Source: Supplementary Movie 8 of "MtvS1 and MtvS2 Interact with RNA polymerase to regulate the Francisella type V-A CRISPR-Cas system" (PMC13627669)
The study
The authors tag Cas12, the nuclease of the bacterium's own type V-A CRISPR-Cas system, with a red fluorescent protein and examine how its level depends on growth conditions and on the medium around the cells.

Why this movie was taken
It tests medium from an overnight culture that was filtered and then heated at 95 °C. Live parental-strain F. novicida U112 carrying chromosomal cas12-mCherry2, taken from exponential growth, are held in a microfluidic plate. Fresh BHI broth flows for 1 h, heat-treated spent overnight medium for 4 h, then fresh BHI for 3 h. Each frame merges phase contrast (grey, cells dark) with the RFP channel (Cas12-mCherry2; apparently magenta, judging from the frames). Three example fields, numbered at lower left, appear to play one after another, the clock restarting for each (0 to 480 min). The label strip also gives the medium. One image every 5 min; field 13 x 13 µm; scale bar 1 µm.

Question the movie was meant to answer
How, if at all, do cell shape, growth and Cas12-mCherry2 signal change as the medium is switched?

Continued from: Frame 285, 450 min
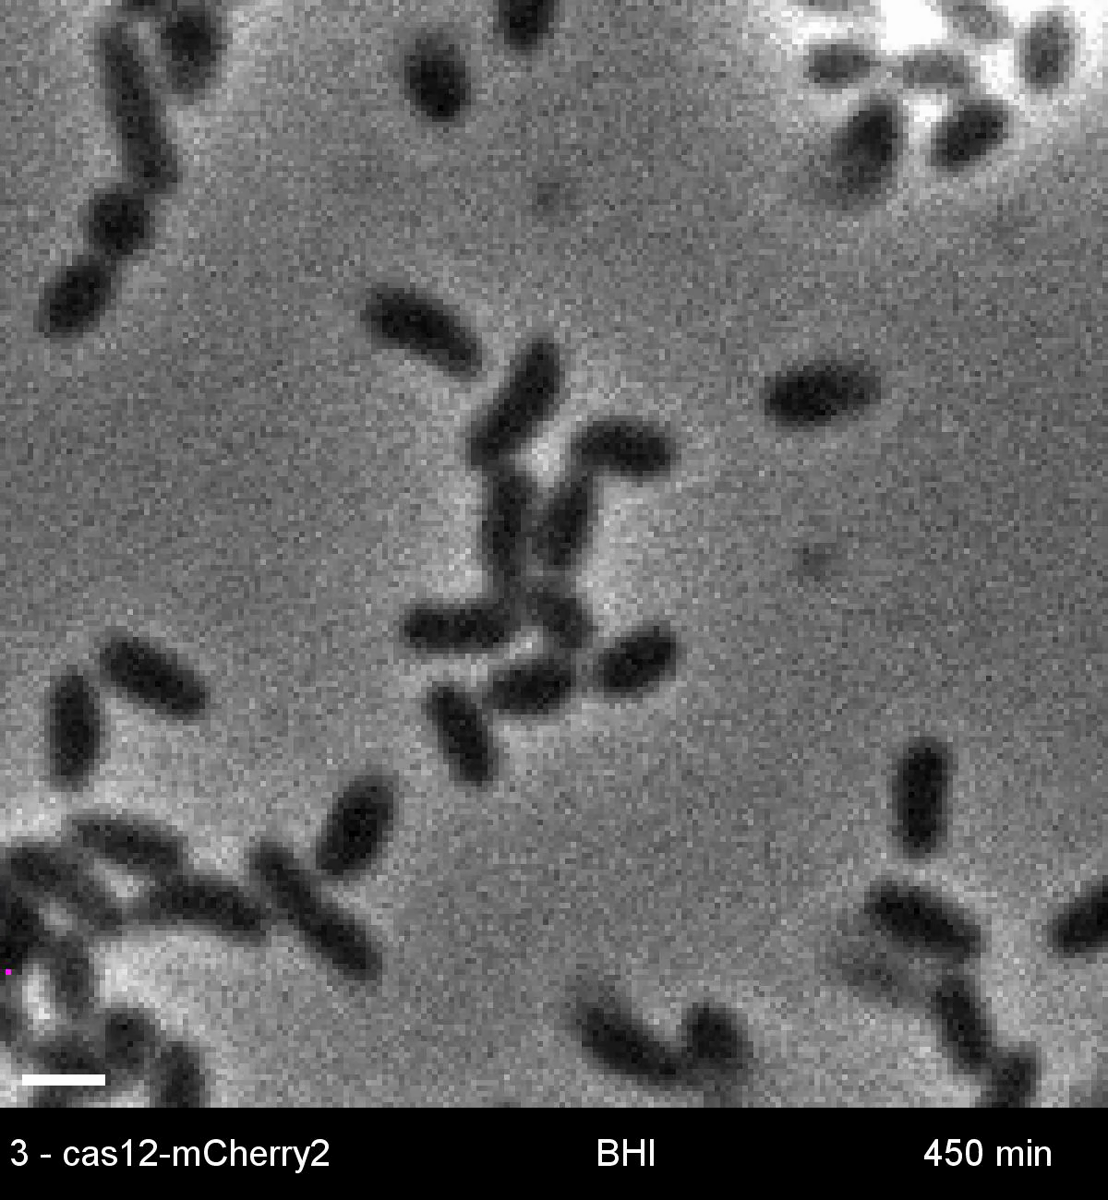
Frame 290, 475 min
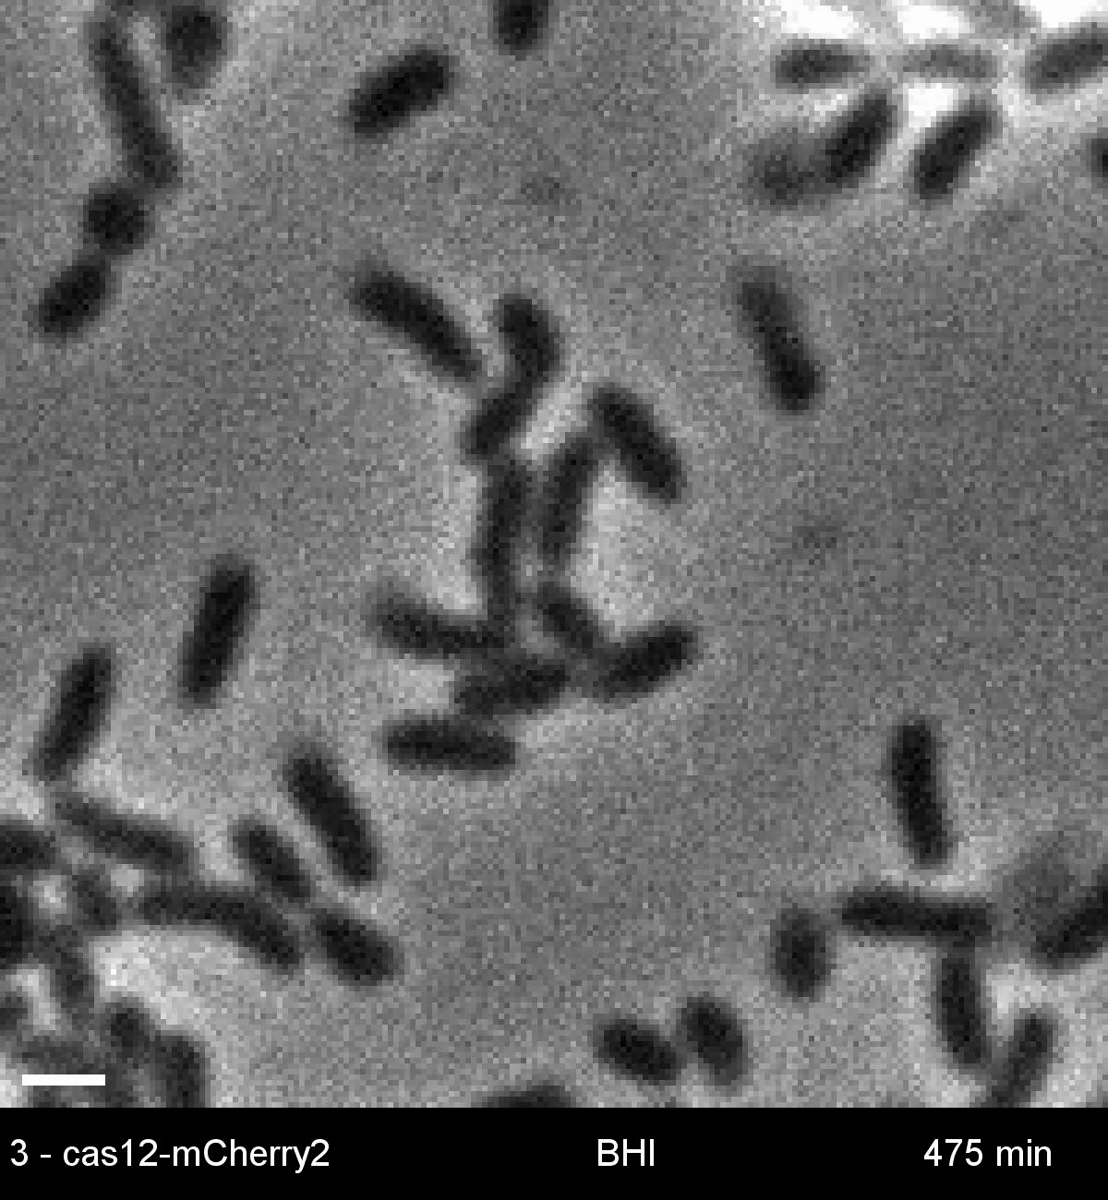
The central and edge lineages keep growing and dividing in fresh BHI. Rods that stay level lengthen from about 1.4 to 1.65-1.75 µm in 25 min, so length doubles in roughly 1.3 to 1.75 h, near but perhaps still below the pre-treatment rate. The long lower-edge rod, about 2.2 µm, pinches and becomes two cells by 465 min. This division length, at or above the founder's 2 µm, further weakens the case for persistently small divisions. The uppermost cell of the central cluster develops a waist and bends sharply there by 475 min, so its daughters are probably separating. The tilted rod near the lower edge abruptly shortens at 475 min as a free cell appears nearby, again suggesting a shed daughter.

The group with the long edge rod remains static after 175 min in BHI, making durable damage or dormancy more convincing.

Cas12-mCherry2 pixels at the dense edge cell are intermittent and absent at 475 min. They show no progressive rise, and other cells remain undetectable.

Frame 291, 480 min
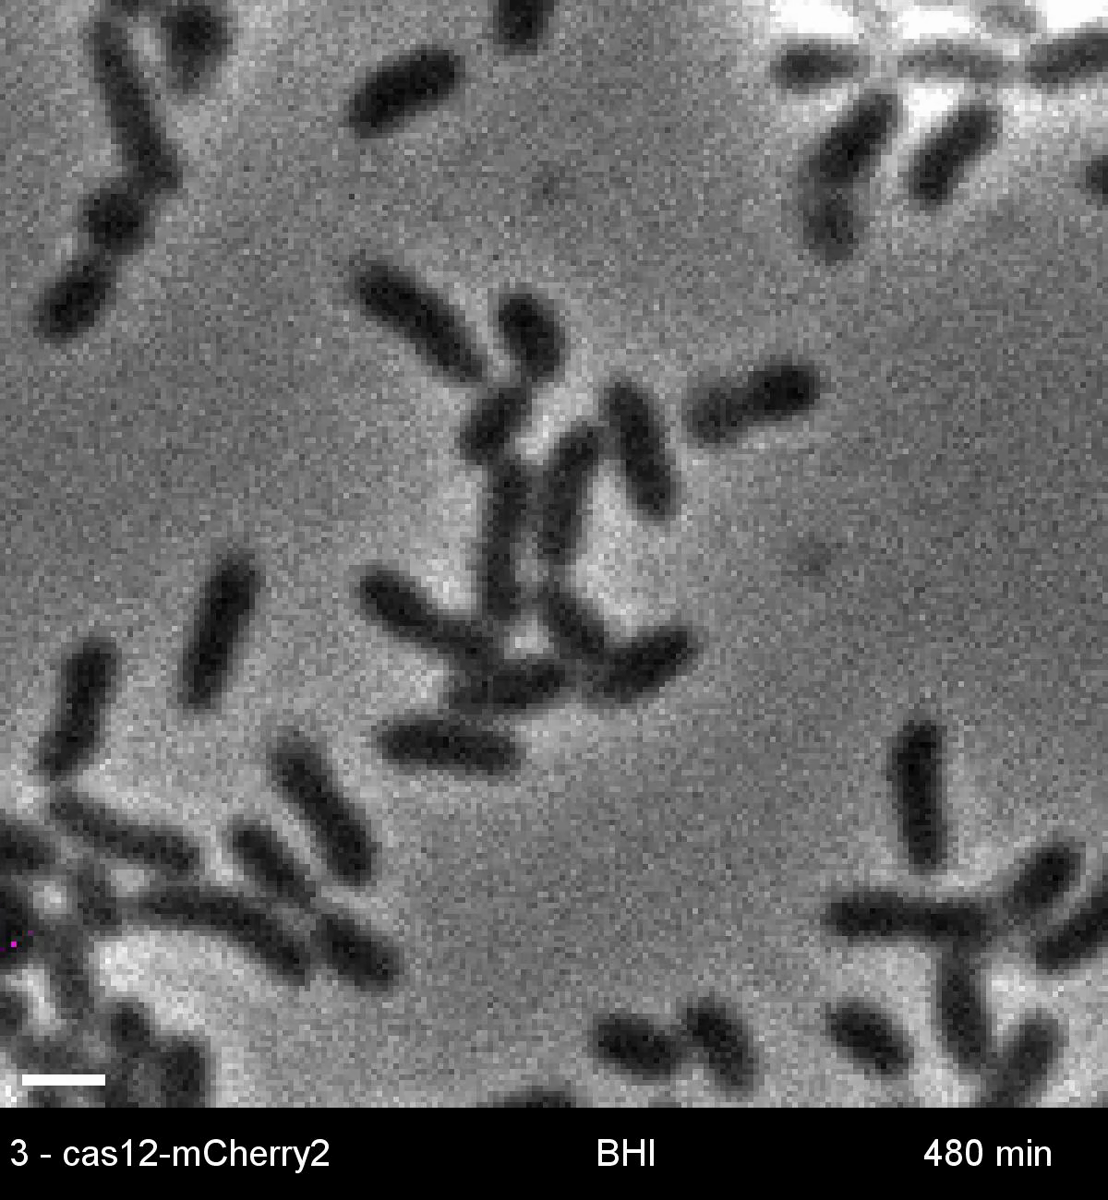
The central lineage ends still dividing in fresh BHI. Its uppermost cell, waisted and bent at 475 min, now forms two offspring of about 1 µm joined at most by a thin link, so that bend did mark daughter separation. The free rod beside the cluster, if it is the same cell swung round by flow, shows a midcell waist at about 1.7 µm. Near the bright region, a daughter swings about its sister's pole into better focus, a passive movement rather than growth.

The long-edge-rod group remains nearly static and phase-dark after 180 min, so dormancy and damage remain unresolved.

Across the three fields, heat-treated spent medium almost stopped growth, slimmed many cells, rounded a few and left division possible; most cells recovered in BHI. Cas12-mCherry2 pixels return in the dense edge cell, so a trace there is plausible, but no field showed a cell-wide rise. In the companion movie with unheated spent medium, shown at the same contrast, most cells round up and several develop clear Cas12-mCherry2 signal. Heating therefore probably removes most of the activity that drives rounding and Cas12, while whatever slows growth largely survives it.

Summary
Francisella novicida couples growth to division, and Cas12-mCherry2 reports the balance between nuclease synthesis and its dilution by growth. In three independent fields, cells in fresh BHI (0-60 min) doubled their area in about an hour, pinching at about 2-2.6 µm. In heat-treated spent medium (about 60-300 min), constrictions already under way finished. Growth then fell more than tenfold within about half an hour: total cell area rose only about 6-14% from 120 to 300 min. Many cells slimmed from about 0.8-0.9 to 0.65 µm, while a few shortened and broadened toward cocci. Field 1's two daughters did not divide, but some cells in fields 2 and 3 did, so division outlasted growth. Nutrient depletion is the likely cause; heat-stable waste or signals remain possible. Cells stayed phase-dark, with no visible lysis.

When BHI returned, many cells divided within 30-60 min with little added length, probably because they had been held late in their cycle. Most lineages then grew and divided repeatedly until 480 min, at nearly the original pace in field 3 but more slowly in fields 1 and 2. Cas12-mCherry2 never formed a cell-wide signal. Traces recurred in one central cell of field 3 late in exposure and in one dense edge cell after 400 min.

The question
Growth and shape: heat-treated spent medium reversibly slows growth and slims many cells while still permitting some division (field 1, 60-280 min; field 2, 85-295 min; field 3, 85-270 min). Rounding is partial and limited to a few cells (field 1, lower sister; field 2, one top daughter; field 3, edge cells). BHI restores growth in most cells (310-480 min in all fields). Division length approaches its earlier value in field 3, while many cells remain slim.

Cas12: there is no strong induction. The baseline is undetectable, so a decrease could not be seen, and the faint recurrent pixels in field 3 (about 230-325 min) suggest at most a slight, uneven rise. In the companion movie with unheated spent medium at the same contrast, most cells become cocci and several gain clear Cas12-mCherry2 signal within about 2-3 h of exposure. Heat at 95 °C therefore probably destroys most of the activity that triggers rounding and Cas12, but spares what slows growth. The movies do not identify that activity.

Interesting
1. Growth slowing can be separated from Cas12 induction. Cells here nearly stop growing without clear signal, and in another companion movie an mtvS1 nonsense mutant still rounds in unheated spent medium without visible Cas12-mCherry2. Starvation or rounding alone is therefore probably not sufficient, and MtvS1 is needed. Fractionating the medium by size or treating it with protease, then adding it to fresh BHI, would test whether a heat-labile factor is enough.

2. A few cells rounded despite heating, and one in field 2 stayed broad, reaching about 1.7 µm long by 480 min without dividing. A leftover of the heat-sensitive activity or disturbed wall synthesis could explain this. The broadening is fairly certain, the cause speculative. Fluorescent D-amino acid labelling, or graded mixtures of heated and unheated medium, would help.

3. The long-edge-rod group in field 3 barely grew for 180 min in BHI while nearby cells multiplied. Dormancy, lasting damage or poor local medium exchange could explain this. The stasis is clear, but it is one group. Longer recovery, a membrane-potential dye and a flow tracer would separate these.

4. Several slowed cells divided soon after BHI returned, at only about 1.6 µm in field 3, whereas untreated cells pinched at about 2 µm or more. Starvation may hold cells after chromosome replication but before septation. I am moderately confident in the timing, not the mechanism. Imaging FtsZ and a replisome marker through the switch, in many more cells, would test it.

